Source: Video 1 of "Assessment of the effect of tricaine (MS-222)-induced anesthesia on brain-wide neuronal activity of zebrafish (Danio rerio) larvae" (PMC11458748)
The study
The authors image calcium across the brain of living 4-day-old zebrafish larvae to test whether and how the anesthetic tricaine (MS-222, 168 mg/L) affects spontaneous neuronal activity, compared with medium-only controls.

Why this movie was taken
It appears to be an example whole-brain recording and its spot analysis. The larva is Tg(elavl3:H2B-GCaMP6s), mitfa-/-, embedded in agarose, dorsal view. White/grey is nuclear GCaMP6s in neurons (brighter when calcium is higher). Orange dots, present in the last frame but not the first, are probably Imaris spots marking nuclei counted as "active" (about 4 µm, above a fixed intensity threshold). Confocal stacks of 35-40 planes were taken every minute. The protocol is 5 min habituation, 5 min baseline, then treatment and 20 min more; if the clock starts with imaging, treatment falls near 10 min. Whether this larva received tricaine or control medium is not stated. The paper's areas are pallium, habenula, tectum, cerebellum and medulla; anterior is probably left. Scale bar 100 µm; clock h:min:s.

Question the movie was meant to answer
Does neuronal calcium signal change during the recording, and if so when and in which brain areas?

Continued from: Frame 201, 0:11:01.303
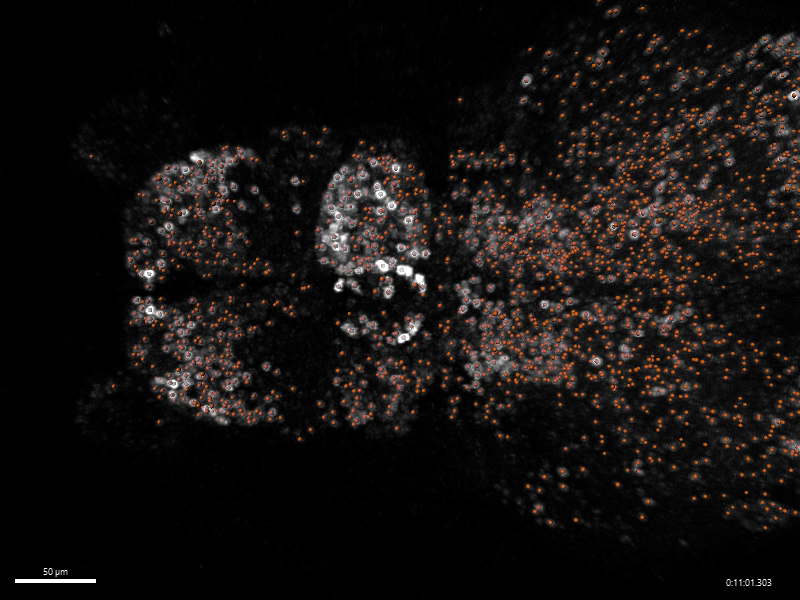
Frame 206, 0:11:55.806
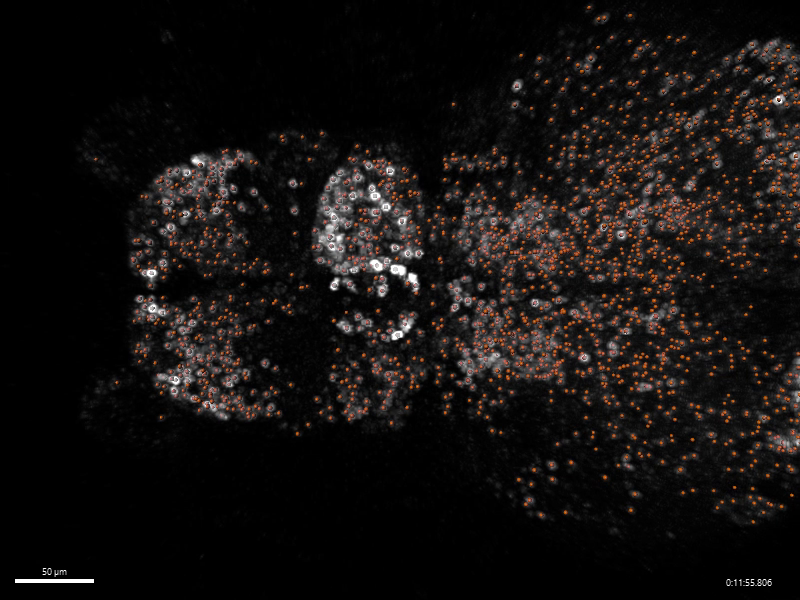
The brain shows no new calcium response over this interval. The reduced pallial signal neither recovers nor deepens, and the bright habenula, pineal ring and front of the tectum keep the same bright and dim neurons. The regions draw together smoothly as the view zooms out, with no sudden step, so the display is still holding the volume that appeared at eleven minutes. The extra bright cells at the hindbrain edge come into view with the zoom and are not newly active.

The forebrain dimming therefore still rests on the same measurements as before, and its apparent persistence cannot count as evidence for sustained drug-induced quieting. Tricaine reaching the brain could be lowering firing there, but ordinary spontaneous change, or a small change in depth that this view cannot show, could do it too. The next volume is the real test: tricaine's block of sodium channels should eventually reduce firing in the tectum and hindbrain too, whereas a spontaneous lull could lift again in the forebrain.

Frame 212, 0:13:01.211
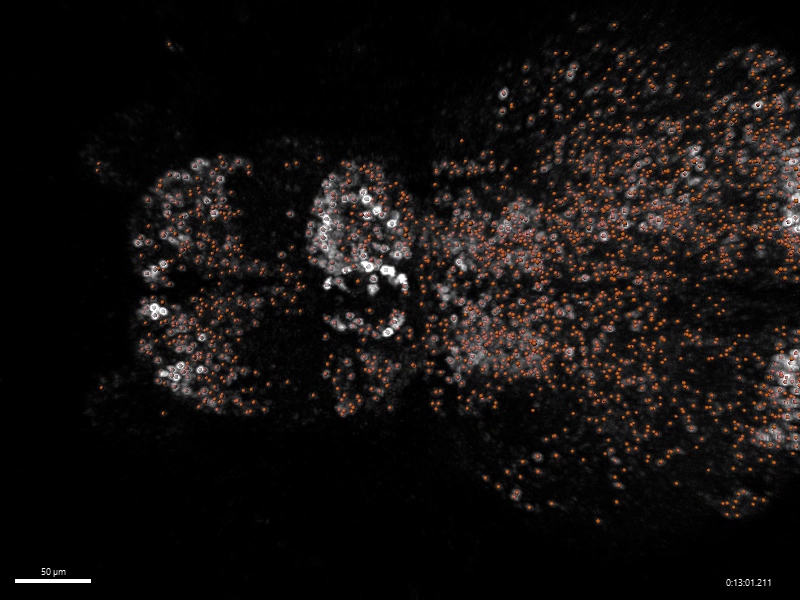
The forebrain stays quieter while the tectum and hindbrain do not follow, so this still does not look like brain-wide suppression. Two new volumes appear, just after twelve minutes and at thirteen, and the pallium does not recover in either; in the second it loses a further seventh of its signal. Some bright cells at the outer edge of its lobe on the bright habenula's side fade further, yet a pair near the front midline stays intense. The bright habenula loses more of its general glow, by about 15% over both volumes, and the other habenula dims in the second, while scattered neurons and the pineal ring remain bright. Reduced excitability under tricaine could lower forebrain calcium this way, and its persistence through new measurements slightly strengthens that reading.

Against a uniform block, spots remain dense in the tectum, whose signal is level or slightly higher, and a few lateral cells behind it brighten; single cells near the tectal midline fade. The strongly labelled masses at the hindbrain edge mostly come into view as the view zooms out, so their earlier state is unknown. The brain shifts forward by about 1 µm at the second step, which is too little to explain a forebrain loss spread over several nuclei, although a change in depth remains possible.

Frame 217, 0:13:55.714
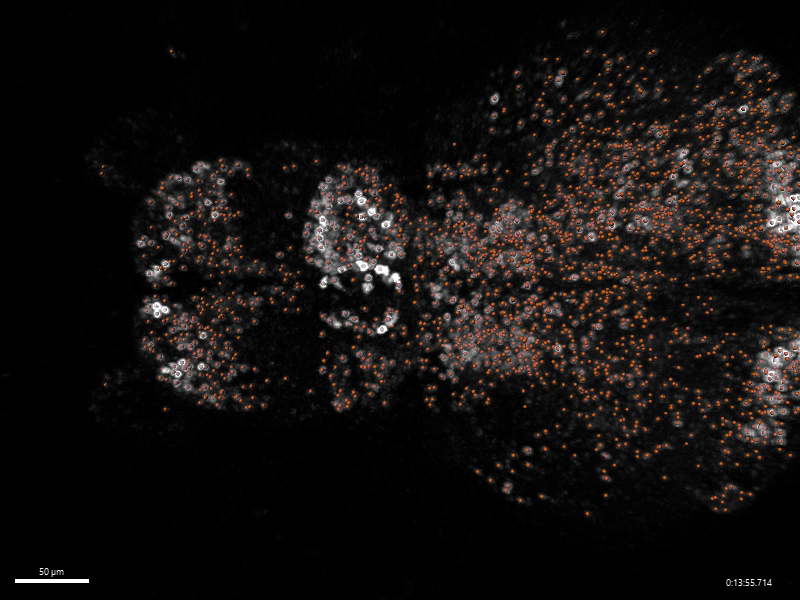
The brain yields no new measurement over this interval: pallium, both habenulae, pineal ring, tectum and hindbrain edge keep the same bright and dim cells, because the display is still holding the volume from thirteen minutes. They draw together just as the gentle zoom-out predicts. The forebrain's continued dimness therefore adds no evidence for drug-induced quieting, and the tectum's unchanged signal does not show that its neurons resisted tricaine.

The bright habenula's signal is as steady as the rest, so its lost glow has neither returned nor deepened. The hindbrain masses enter the view further with the zoom rather than activating. Because they are already intense when their inner parts become visible, nothing here tells whether they were always so bright or brightened while outside the view.

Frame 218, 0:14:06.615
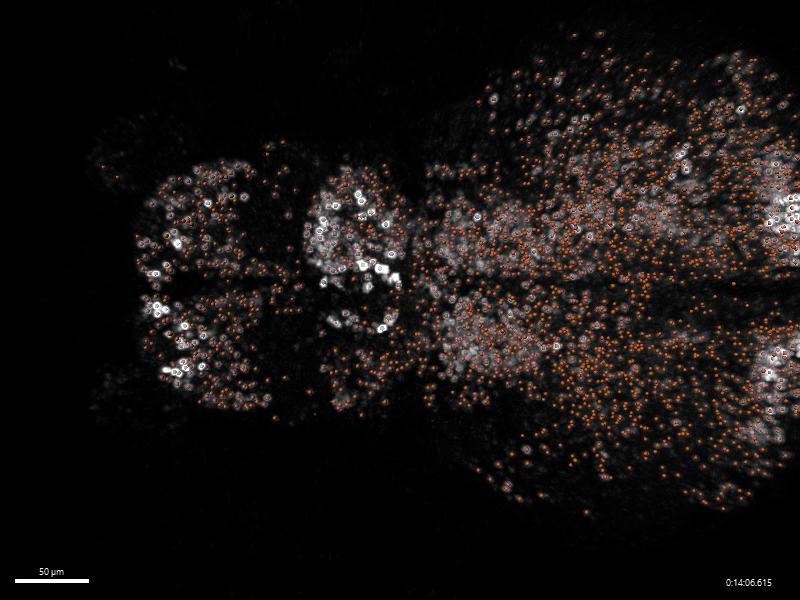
The tectum gains calcium signal in the first new volume after fourteen minutes. Haze and ringed nuclei brighten in its front part by about a tenth and farther back by about a fifth, while spots increase on both sides. On the dim habenula's side they mark mostly dim nuclei, so many cells may have crossed the threshold by only a small amount. In the pallium, several neurons near the front now stand out, and spots extend farther into the rear of both lobes, but the pallium's overall gain is less than a tenth and leaves it far below its baseline.

Renewed spontaneous firing could do this, and it is the opposite of the brain-wide quieting expected of tricaine about four minutes after the presumed treatment. It weakens my reading of the forebrain loss as sustained suppression. The gain is selective: the habenulae dim slightly and the pineal ring is unchanged, so this is not simply a brighter display. The brain moves less than half a micrometre sideways. A change in depth may still have brought different neurons into view, and this volume alone cannot establish activation.

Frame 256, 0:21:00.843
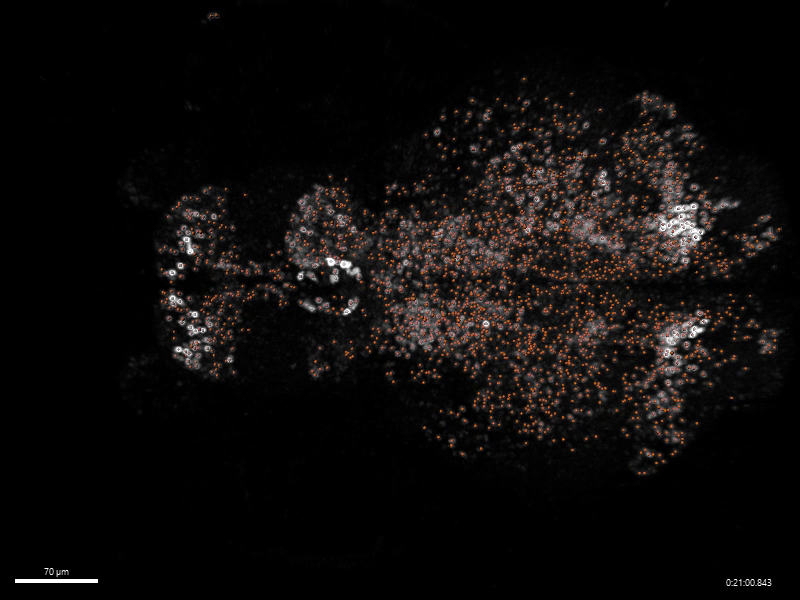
The forebrain loses signal again over these seven minutes while the tectum and hindbrain keep theirs. The tectal gain of fourteen minutes is gone one volume later, at fifteen, so it was a transient, and the rear of both pallial lobes fades by sixteen. The bright habenula then dims steadily, losing about a third of its signal by 21 minutes although its outline barely shrinks, and the other habenula fades by a similar proportion and loses most of its spots. The pallium itself levels off after about sixteen minutes, with a few front neurons still bright.

Falling excitability under tricaine could lower calcium this way. But the paired hindbrain groups, probably cerebellar, stay bright and the pineal ring loses less than the habenulae, which argues against uniform silencing or simple bleaching. One neuron beside the tectal midline, on the dim habenula's side, is bright in every volume from fifteen minutes onward.

The pallium seems to approach the pineal ring, but it does so smoothly while single volumes are held, as a receding viewpoint makes it, so this is not the larva tilting. Displacement instead nearly stops: the brain moved about 0.4–1.2 µm between most earlier volumes and 0.2 µm or less from fifteen minutes on. An anesthetized larva would lie still like this, but settling in the agarose would look the same. If the habenular dimming is real, its earlier brightness was not sensor level alone.

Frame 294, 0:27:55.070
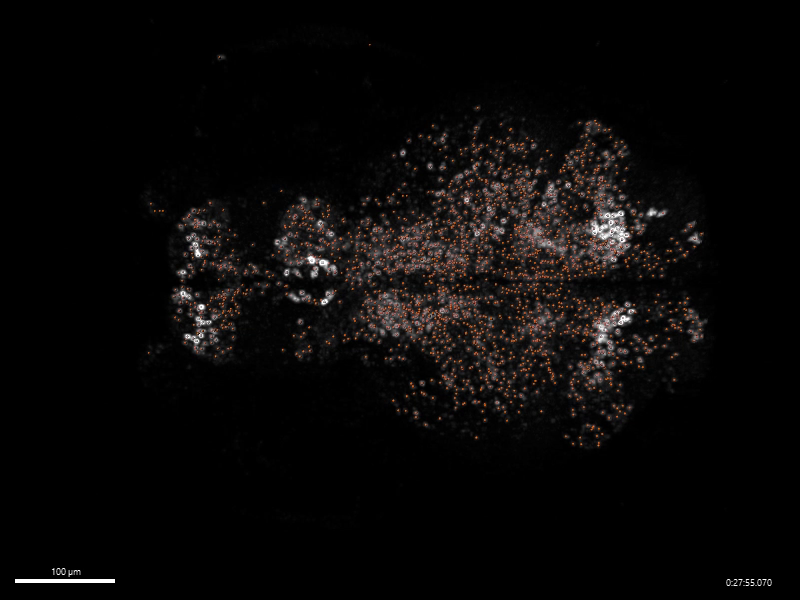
The brain settles into a plateau here: the tectum and the probable cerebellar groups keep their signal, and the pallium shows no further clear collapse. The bright habenula stays subdued and still creeps downward, by roughly 15%, while the surviving cells of the pineal ring remain intense.

Individual neurons still change. The bright cell beside the tectal midline, on the dim habenula's side, holds its signal through the 23-minute volume and is gone in the one just after 24. Having been bright in every volume since fifteen minutes, it had either fired repeatedly or kept its calcium high. A pair just in front of the cerebellar group on the other side stands out at 22 minutes and is much weaker a minute later. Both probably reflect firing followed by calcium clearance, so some neurons apparently remain excitable more than ten minutes after the presumed treatment. The brain now moves by no more than about 0.1 µm between volumes, so displacement cannot explain these changes.

That argues against complete silencing, but fits either a partial tricaine effect or an untreated larva whose forebrain activity declined for other reasons. In other larvae, tricaine at this dose reduced the number of responsive pretectal neurons without silencing them all (PMC8996001). The lasting forebrain loss is regional, and I leaned too far toward drug action when I counted its persistence in that direction.

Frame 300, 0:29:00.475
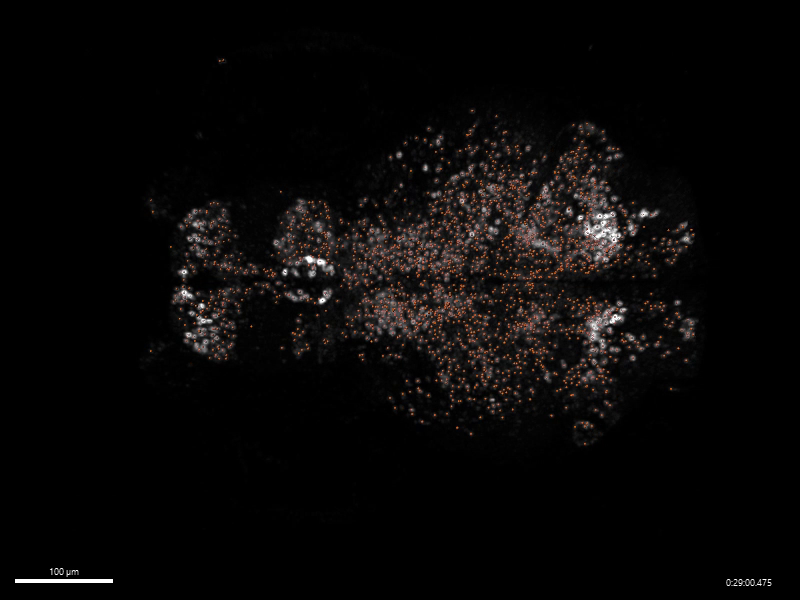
Most of the brain stays on its plateau, with two new volumes, near 28:06 and at 29:00, showing local changes rather than general quieting. In the first, two neurons just in front of the probable cerebellar group on the bright habenula's side become bright and stay so in the second. They appear to be the pair that stood out at 22 minutes and then faded, so the most likely reading is that the same cells fired again. Repeated activation of the same neurons is stronger evidence of remaining excitability than a single bright cell.

Over the same two volumes, the brightest pallial neurons in the lobe on that side fade while dimmer neighbours remain visible, a lone bright cell near the dim habenula disappears, and the front of the tectum and the opposite cerebellar group weaken slightly. Lower firing could clear calcium this way. The brain moves by less than 0.1 µm beyond the zoom-out, so displacement does not explain it, although a small change in focus might.

Most tectal cells and the pineal ring keep their signal almost 20 minutes after the presumed treatment. That still argues against complete silencing, but cannot distinguish partial tricaine action from an untreated larva.

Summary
In this larva, firing lets calcium into neurons, and some reaches the nucleus, where H2B-GCaMP6s brightens; clearance dims it. One volume per minute, held on display until the next, samples recent activity, not spikes. The clock-zero tilts showed a single volume. The baseline was not flat: the pallium gained nearly a third by 4 minutes, fell back by 7 and partly recovered by 9, while the bright habenula and tectum drifted down 10–20% from 5 to 9 minutes. Just after 10 and at 11 minutes the pallium lost about 30%, ending below every baseline volume, and the bright habenula about 20%. The tectum gained for one volume at 14 minutes. The pallium levelled off near 16 minutes, and both habenulae declined onward. Single cells still changed late: a tectal neuron switched off just after 24 minutes, and a pair in front of the cerebellum lit at 22 and apparently again at 28 minutes.

Matched wide views at 0 and 29 minutes correct some readings. Paired hindbrain groups, probably cerebellar, are about twice as bright at the end, and were already bright at 13 minutes. The pallium's apparent approach to the pineal ring came almost entirely from the receding viewpoint, not from tilt.

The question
The movie answers partly. Signal changes, and differently by region. Between the matched views, displayed signal falls by about half in the rear pallium, two thirds in both habenulae and half around the pineal, but only about 13% across the tectum; the cerebellar groups rise and the visible medulla is unchanged. The sharpest pallial drop is between 9:56 and 11:01, yet habenular decline began earlier. The brain moved 0.4–1.2 µm between most volumes before about 14 minutes and at most 0.2 µm after 15. Stillness and forebrain loss would fit tricaine given near 10 minutes, but treatment is unstated, settling could also end movement, and depth changes are invisible here. Known work at this dose also found partial, not complete, silencing of visual neurons (PMC8996001). The movie shows no uniform silencing and cannot establish a tricaine effect.

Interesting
1. One habenula, the right if the view is not mirrored, starts far brighter, then loses most of that excess, while its dim partner falls by a similar proportion. Habenular responses to light and odor are known to be lateralized (PMC3969106), so this could be declining asymmetric activity on top of unequal sensor expression. Confidence: high in the asymmetry, low in its cause. Test several larvae with a calcium-independent nuclear red reference, alternating light and dark.

2. The probable cerebellar groups brighten while the forebrain dims. Reduced inhibition, movement-related activity or calcium loading could explain this; a depth change could too, though sideways movement is too small. Confidence: high in the brightening, low in a physiological cause. Test with registered, faster imaging, cerebellar cell-type markers, and tricaine versus medium with tail recordings.

3. The midline ring keeps its brightest cells throughout, but cells inside it fade within a minute and gaps open in the ring over the first minutes. Pineal photoreceptors are known to be depolarized in darkness and hyperpolarized by light, so tonic calcium is possible, and scanning light could lower it; strong expression or a depth change may suffice. Confidence: fairly high in identity, low in mechanism. Test with a pineal marker, light steps and calcium-channel block.

